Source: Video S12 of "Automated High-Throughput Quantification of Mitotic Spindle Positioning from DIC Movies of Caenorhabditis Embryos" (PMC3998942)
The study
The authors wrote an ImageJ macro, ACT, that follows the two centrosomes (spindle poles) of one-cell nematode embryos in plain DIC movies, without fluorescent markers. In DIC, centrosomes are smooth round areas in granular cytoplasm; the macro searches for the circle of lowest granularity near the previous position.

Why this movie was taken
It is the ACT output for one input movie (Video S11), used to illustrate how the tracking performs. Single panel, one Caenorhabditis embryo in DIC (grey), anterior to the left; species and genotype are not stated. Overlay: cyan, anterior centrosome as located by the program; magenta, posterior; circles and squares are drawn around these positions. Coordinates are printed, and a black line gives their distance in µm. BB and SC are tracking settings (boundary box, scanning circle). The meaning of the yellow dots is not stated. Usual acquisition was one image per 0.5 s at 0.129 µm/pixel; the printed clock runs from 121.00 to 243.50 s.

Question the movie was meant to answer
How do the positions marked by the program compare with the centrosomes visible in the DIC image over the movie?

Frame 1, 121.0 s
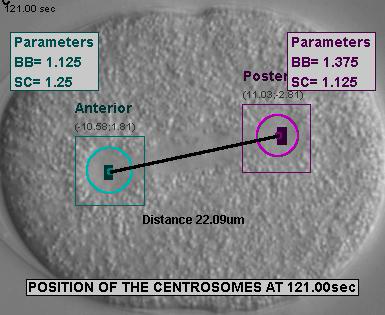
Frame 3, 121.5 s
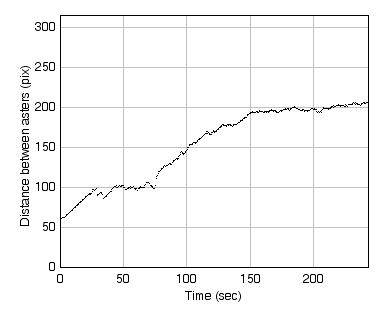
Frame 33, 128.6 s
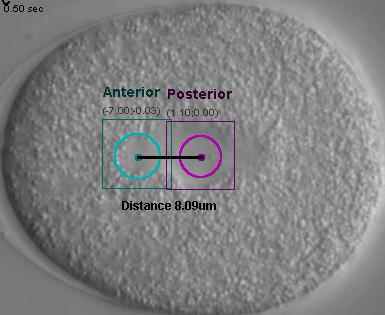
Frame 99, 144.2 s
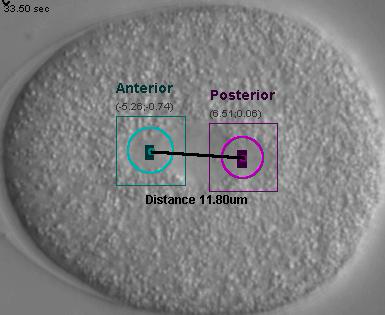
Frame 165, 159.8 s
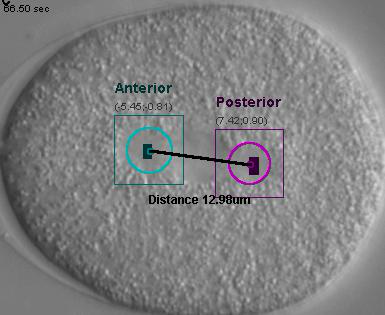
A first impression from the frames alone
Early mark drift is locked to the pixel grid: one grid step per frame, each mark creeping inward. Seen: the printed posterior axial values go 2.13, 4.06, 6.00 µm at 6.5, 14.0 and 21.5 s. That is 15 pixels in each 15 frames, or one 0.129 µm pixel per frame. The anterior values go -7.00, -6.61, -6.13, -5.64 at 0.5, 6.5, 14.0 and 21.5 s, a quarter pixel per frame throughout. All printed posterior axial values sit on a whole-pixel grid, while the anterior axial values and the transverse values fall on quarter pixels. Inference: each mark moves one unit of its own grid per frame, so the straight ramps are probably a systematic search or tie-break bias in nearly uniform smooth cytoplasm rather than random loss of the target. If the anterior was followed forward and the posterior backward, as the tutorial suggests, both walk inward in their own processing direction. This gives a signature for spotting false motion in other ACT tracks.

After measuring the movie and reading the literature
Spindle tracker's early drift is a speed limit
In this worm-embryo movie the steady early "movement" of the two spindle-pole marks is best explained by the tracking program pressing against the edge of its own search box, which lets a mark go inward by only one small fixed step per frame; the same one-sided limit was measured in all five output movies examined.

A one-cell nematode embryo is followed by a program that seeks the smoothest disc near each spindle pole's last position. The straight early drift of both marks is locked to the pixel grid, as reported. The posterior mark makes 39 of 39 one-pixel steps between 3.5 and 23 s; the anterior mark makes 49 of 49 quarter-pixel steps from 0.5 s. The visible posterior pole does not make this journey: by eye it stays near x = 250-265 px while the mark lies up to about 6 um inward, over the spindle and chromosomes.

The proposed cause is half right. The effect is systematic and each mark walks inward in its own processing direction. It is unlikely to be a tie-break in featureless cytoplasm: granularity falls from mark to spindle in at least 13 of 14 sampled frames. The supplementary table gives a search box reaching about one pixel inward and half a box height outward. In 5 of 5 output movies no posterior step exceeds one pixel per frame (or two per two frames) in the capped direction, while jumps of 5 to 12 pixels occur the other way.

The causal test is good but not complete. A home-made tracker with this box matches the anterior path within 1.9 px RMS in this movie, and a symmetric box drops the mark into the spindle. The posterior ramp came out in 15 of 20 runs; it failed in all four with the kernel size nearest the paper's description, and in one with the largest kernel. Reversed and mirrored runs were not made, and the macro code was not available.

The quarter pixel is specific to this movie: it repeats in 0 of 4 others, where the step is about 0.81 or 0.38 px. A rounding remainder of the box height fits all five, partly after the fact. In S12, S2 and S10, 0 of 105 readable anterior steps were zero.

As a signature of false motion, only long runs help, since 16-59% of posterior intervals lie at the cap. A 48-frame run in S4 is probably the straight segment leaving the manual curve in Fig. 4D; the time axes were not aligned.

The paper already presents this movie as an early failure that recovers, and prints the box limits. New here is the counted one-sided cap and its link to the ramps. It is a software artefact, not biology, of use mainly to people reusing these tracks; any effect on published comparisons is untested. Reading the macro code and re-running it with a symmetric box would decide.

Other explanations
1. Tie-break or scan-order bias in nearly uniform cytoplasm (first reader): about 0.04. For: fixed step, fixed direction. Against: granularity slopes inward in at least 13 of 14 frames, and widening the box makes marks leap inward.
2. Real pole movement at constant speed: about 0.01 for the posterior. Against: pole at about 250-265 px by eye, click 6.3 um away, 39 of 39 identical whole-pixel steps. For the anterior, some true inward shift is not excluded, but not one that sets the step size.
3. Random loss of target: about 0.01. Against: identical one-sided steps.
4. Display rounding or interpolation between keyframes: about 0.01. Against: transverse values vary from frame to frame in the same frames, and squares agree with print along the axis to within about 2.3 px.
5. Repeated or spliced frames: not formally tested; transverse values and image texture differ between frames.

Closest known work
PMC3998942 (source paper, opened): nearest. Same box limits and same early failure in print; what is left is the step-by-step link from the box to the ramps, the cap counted in 5 of 5 output movies, and the movie-dependent anterior step.
PMC5707392 (pixel-locking correction, passages opened): false structure tied to the pixel grid in tracking; differs because sub-pixel estimates are pulled to pixel centres by small fitting windows, not held at a window edge.
PMC7698887 (peak-locking in cross-correlation; abstract only): same family, different cause.
PMC1175842 (nuclear detection in DIC by local entropy; abstract only): related image principle.
PMC5794175 (42 nematode species; abstract opening only): not checked for use of this program.
General knowledge: a tracker following at the edge of its search window is a familiar failure. Only four searches were made.

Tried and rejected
Fourfold upscaling as the source of quarter pixels: rejected, since other movies have 0.38 and 0.81 px and posterior x is whole-pixel. Rounding 4% of height to the nearest integer: did not fit S10; floor did (inference). Identical steps as a marker of false motion: weakened, since 16-59% of posterior intervals lie at the cap in all five movies (44% S12, 45% S2, 59% S10; 25% S4 and 16% S8, where both frames of a pair must be capped), including tracks presented as good. Against my reading: the 3.2 px kernel failed for the posterior in 4 of 4 starts, the 9 px kernel in 1 of 4, and a 3 px cap had a lower whole-movie RMS than the printed box with the 3.2 px kernel. Printed and detected anterior vertical positions differ by up to about 10 px in spread, with misdetected squares around frames 107-111 the likely reason, so vertical values there are less certain. Automatic reading of all frames was not done: only frames 33-112 (anterior) and 33-81 (posterior) were analysed from print.

